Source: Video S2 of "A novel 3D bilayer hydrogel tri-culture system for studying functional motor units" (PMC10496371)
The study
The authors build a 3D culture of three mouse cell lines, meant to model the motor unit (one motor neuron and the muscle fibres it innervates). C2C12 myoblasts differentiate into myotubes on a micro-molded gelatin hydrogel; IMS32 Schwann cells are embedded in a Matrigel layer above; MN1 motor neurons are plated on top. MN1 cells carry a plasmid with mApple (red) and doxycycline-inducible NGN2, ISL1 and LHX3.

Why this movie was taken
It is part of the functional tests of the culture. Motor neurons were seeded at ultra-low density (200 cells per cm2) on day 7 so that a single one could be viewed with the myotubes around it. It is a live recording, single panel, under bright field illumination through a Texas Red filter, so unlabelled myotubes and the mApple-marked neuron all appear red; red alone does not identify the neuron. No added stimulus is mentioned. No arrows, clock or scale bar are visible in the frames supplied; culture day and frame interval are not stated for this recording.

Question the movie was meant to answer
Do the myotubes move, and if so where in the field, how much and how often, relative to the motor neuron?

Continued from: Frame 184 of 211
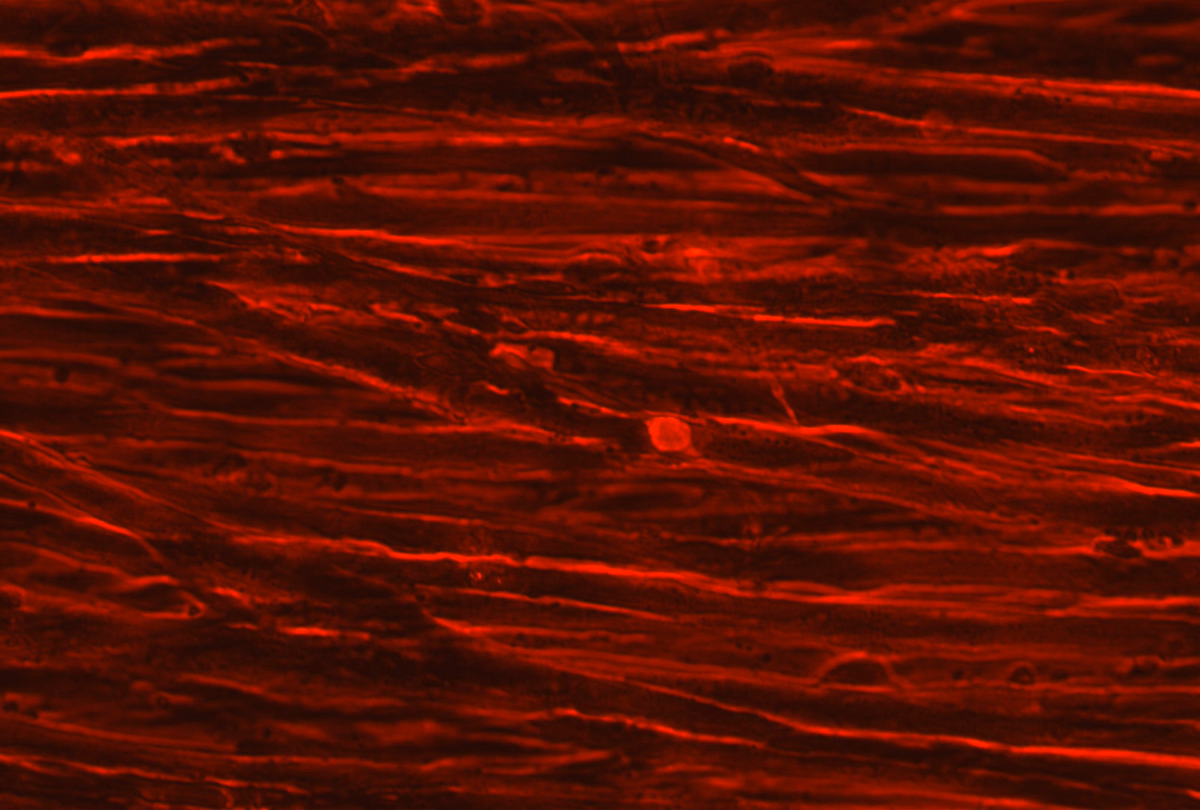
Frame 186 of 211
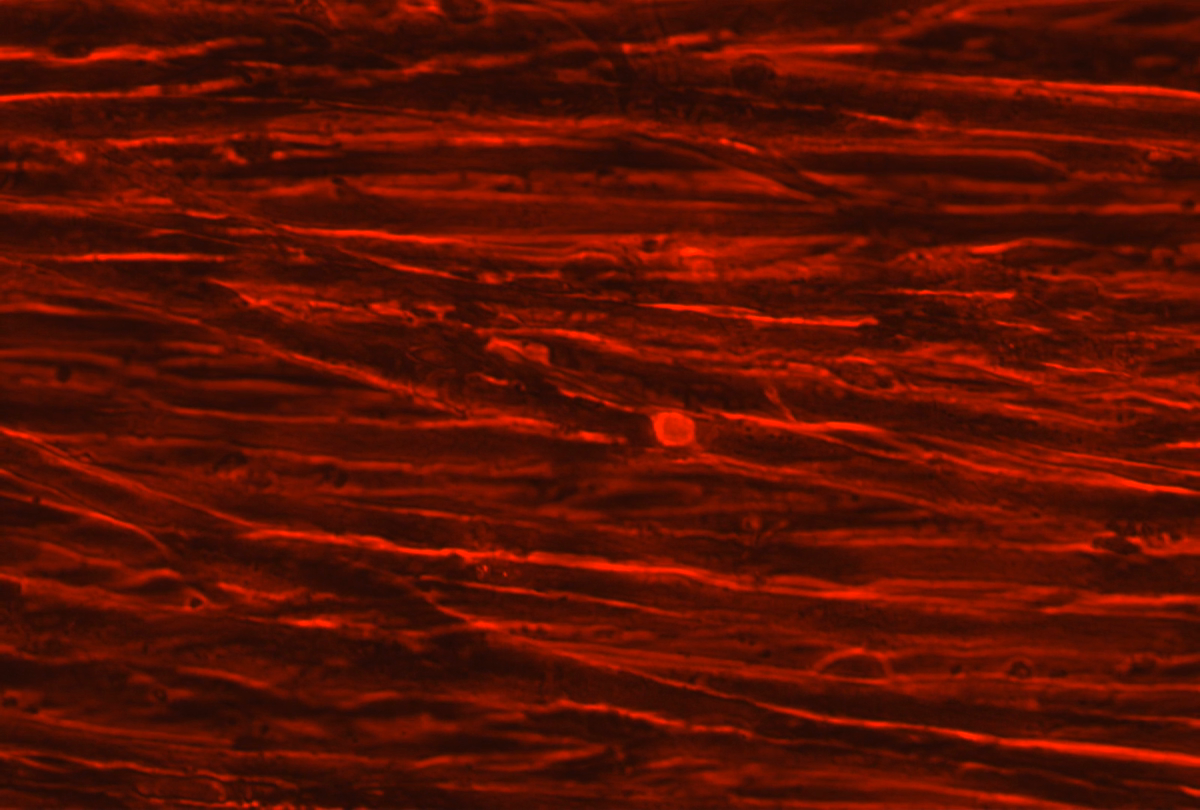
The slower group of myotubes twitches again, while the regularly beating band still shows no beat of its own. Between frames 184 and 186, the oblique fibres below and to the left of the soma shift rightward and up. The blunt fibre end above and to the right slides leftward by about a third of the soma's width, and the irregular cell and spur go left by less. Several fibres smear at 185, suggesting rapid shortening as calcium is released. Muscle along the upper edge moves less than a tenth of the soma's width, so local force is drawing fibres inward.

The previous slow twitch began at frame 87, so 98 frames separate these two, against 62 before. None occurred in between, which supports sporadic triggering. Firing while the band is silent also favours separate triggers. The soma is carried right and up, as before, which fits towing and does not show that it fired.

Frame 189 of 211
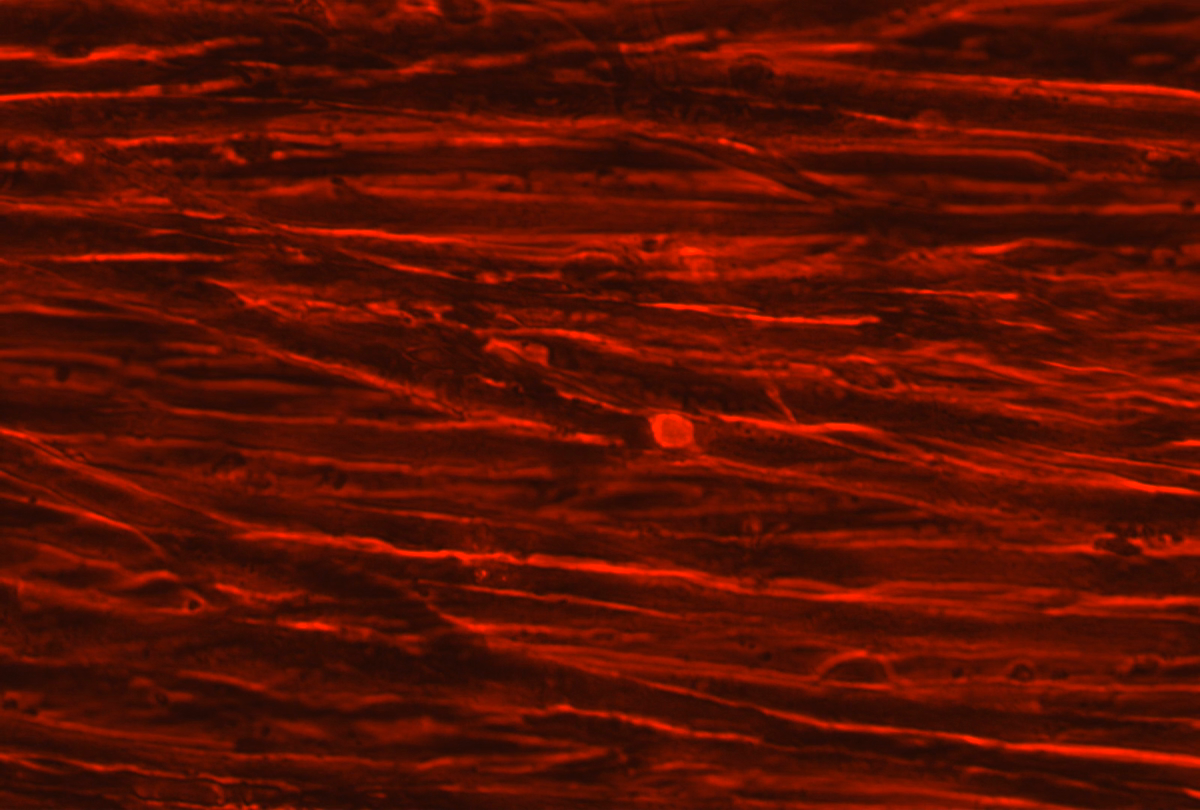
The slower group of myotubes holds its contraction briefly, then begins to relax. Below and to the left of the soma, the oblique fibres stay displaced through frame 188, then slip left and downward at 189, and the soma settles the same way with them. Release again comes about four frames after onset, as in the twitches near frames 25 and 87. Triggering is therefore irregular but the twitch itself is repeatable, probably because calcium release and reuptake take a similar time once started.

The right side lags: the blunt fibre end remains drawn leftward, with little recoil yet. The irregular cell also stays near its leftward position, whereas after the frame 88 twitch it moved back rightward almost at once. With the regular band now silent, that difference strengthens the idea that a regular beat, rather than recoil alone, moved it then. The soma follows the fibres, which fits towing and shows nothing of its firing.

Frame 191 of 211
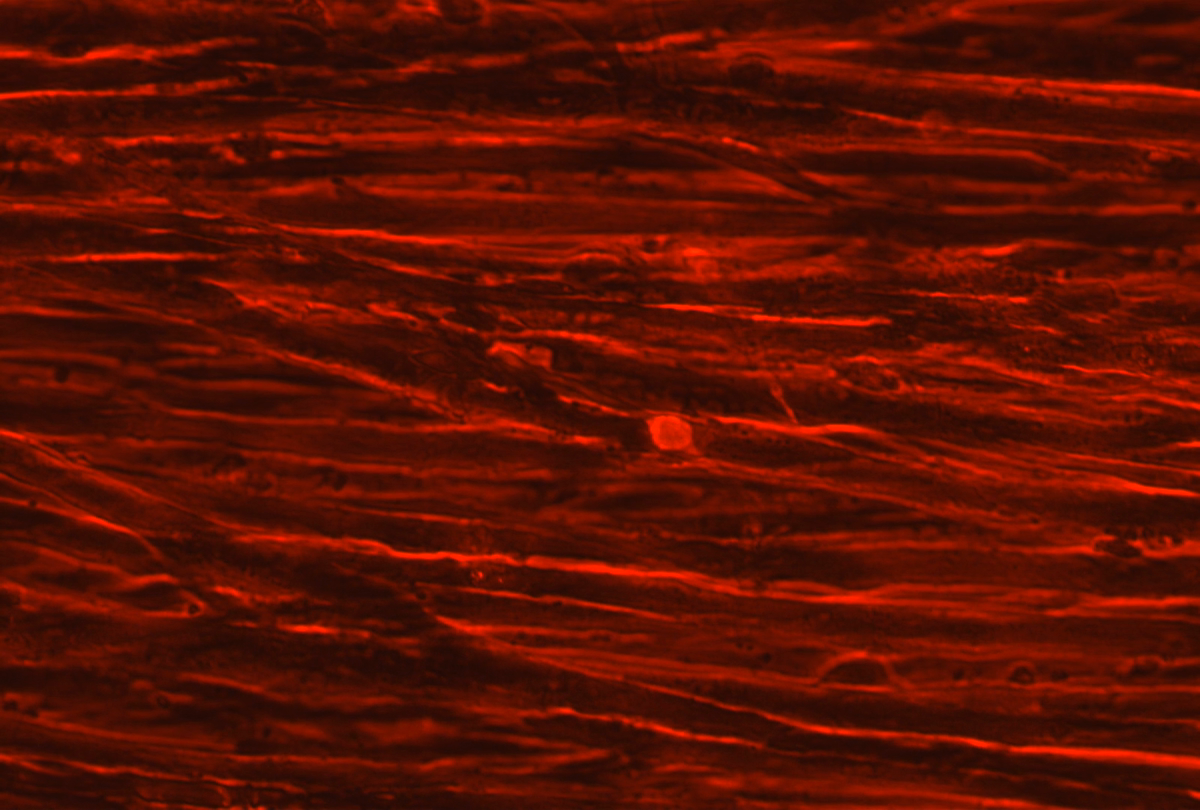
The slower group of myotubes is now relaxing on its right side too, about a frame after its left side let go. The blunt fibre end above and to the right of the soma slides back rightward along its own axis by about a quarter of the soma's width, while the oblique fibres below and to the left ease further left and down. The ends that were drawn inward are separating, probably as calcium falls and cross-bridges detach. The same left-then-right order followed the twitches near frames 25 and 87, so the lag is probably built into how these fibres relax or are loaded.

The irregular cell and spur creep rightward by less than a tenth of the soma's width, which fits recoil alone. The regular band therefore still shows no beat of its own. The soma settles slightly left and down with the lower fibres, again as if towed, so its firing remains unknown.

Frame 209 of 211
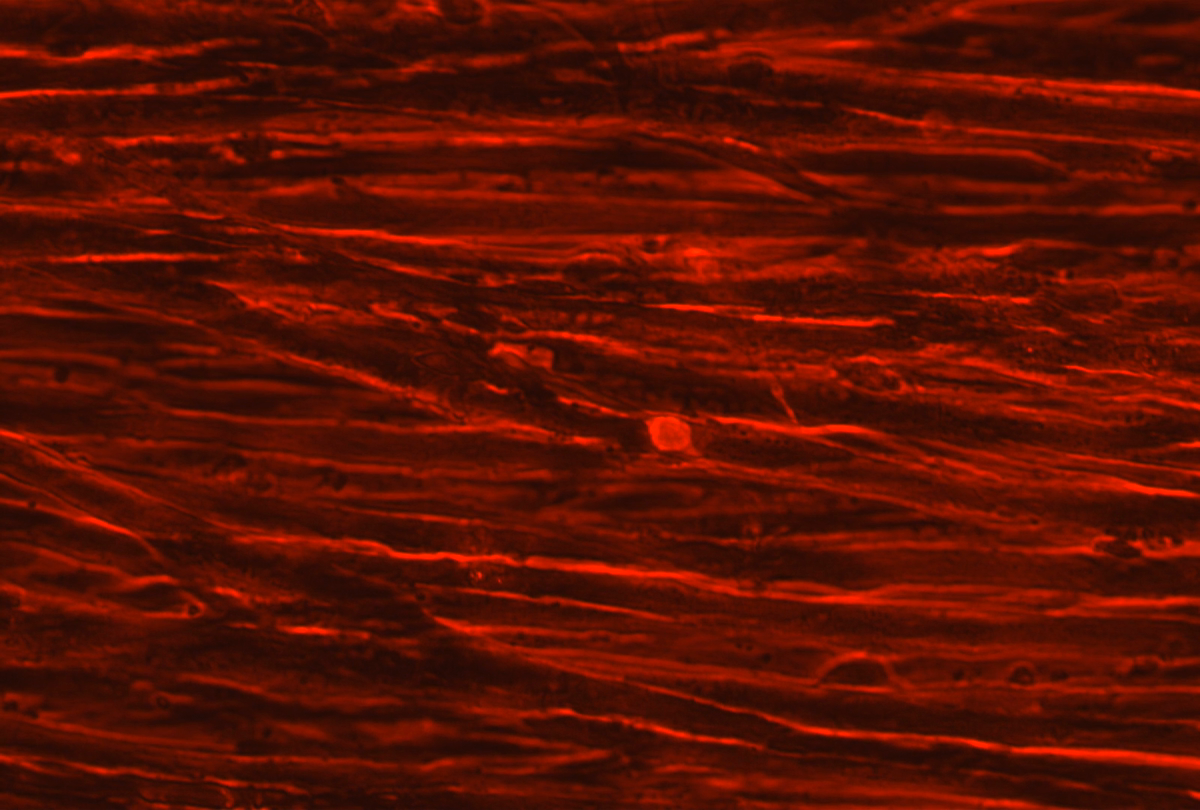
The muscle finishes relaxing from the slow twitch, and the only beat that follows comes from the thin fibre near the lower edge. The lower-left oblique fibres and the soma settle by only a sliver, and the blunt fibre end, which had recovered most of its travel, creeps back slightly. This is probably the last elastic recoil of gel and neighbouring fibres after cross-bridges detach.

The lower fibre pulls at frame 198, 15 frames after its pull at 183, so the large twitch between them has not reset it. Its small, regular beat has outlasted the band's.

The irregular cell stays at rest, and the band above the soma shows no beat. It has been silent since relaxing around frame 157, having started its last pull at 150, and has missed three beats at its recent interval. "Mild slowing" at frame 150 now looks too weak a description: its pacing has paused. The slow twitch did not restart it, so mechanical tugging alone was not enough to trigger it here. A silenced neuron or a quiet pacing myotube would look the same.

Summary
Aligned C2C12 myotubes contract when calcium release lets myosin pull on actin, and recoil as calcium is pumped away. Here they twitched repeatedly, with no added stimulus mentioned, around a rounded cell that is probably the MN1 motor neuron. A band just above the soma fired at frames 9, 22, 35, 48, 61, 75, about 89 (overlapping a larger twitch), 103, 119, 134 and 150. Its ends closed toward the stretch beside the soma. The interval lengthened from 13 to 15–16 frames, then the band stayed silent from about 157 to the end.

A second group produced larger twitches starting at frames 25, 87 and 185. Each drew the lower-left oblique fibres rightward and the upper-right blunt fibre end leftward, held briefly, then released. A thin fibre toward the lower edge made small pulls every 15–16 frames throughout, near 11, 43, 58, 74, 106, 122, 137, 153, 168, 183 and 198; those due near 27 and 90 coincided with larger twitches. The soma followed its neighbours, probably by towing. Nothing visible in the neuron marked any twitch.

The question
Yes, the myotubes move. Three sites are active: the band just above the presumed neuron, a group whose pull spreads across most of the field, and a thin fibre well below the soma. Band beats move the irregular cell about a fifth of the soma's width (frames 36 and 104, against rest at 177). Large twitches move the blunt end a third to two-fifths of that width and fibres near the right edge about half, 62 and then 98 frames apart (88, 186). The lower fibre moves under a tenth. The upper edge moves least, only slightly and only in large twitches. Without a scale or frame interval, speed and real rate are unknown. The movie answers where, relative amount and frequency in frames, but not whether the neuron drives movement.

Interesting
1. Three sites keep different schedules despite mechanical coupling. The lower fibre and the large group fired while the band was silent, so separate triggers are likely (fairly confident). Cultured rat myotubes fire spontaneously without neurons (PMC5095645), so muscle pacing is plausible. Calcium imaging could locate each origin; a nicotinic blocker such as α-bungarotoxin, tested separately from tetrodotoxin, would help distinguish muscle pacing from neuronal drive.

2. The band slowed and then stopped although its last twitch had full travel. Triggering probably failed rather than contractility (fairly confident). Its last four beats each came about three frames before the lower fibre's, which may be coupling or chance. Longer recording, then electrical or acetylcholine stimulation during the pause, would test whether the fibres can still contract.

3. In all three large twitches, the lower-left side releases about one frame before the upper-right. This could reflect calcium spreading or clearing unevenly, or different stiffness and attachment. The order is secure, its cause a guess. Fast calcium imaging alongside traction-force mapping could separate these, and repeating it after cutting fibres between the sides would test mechanical coupling.

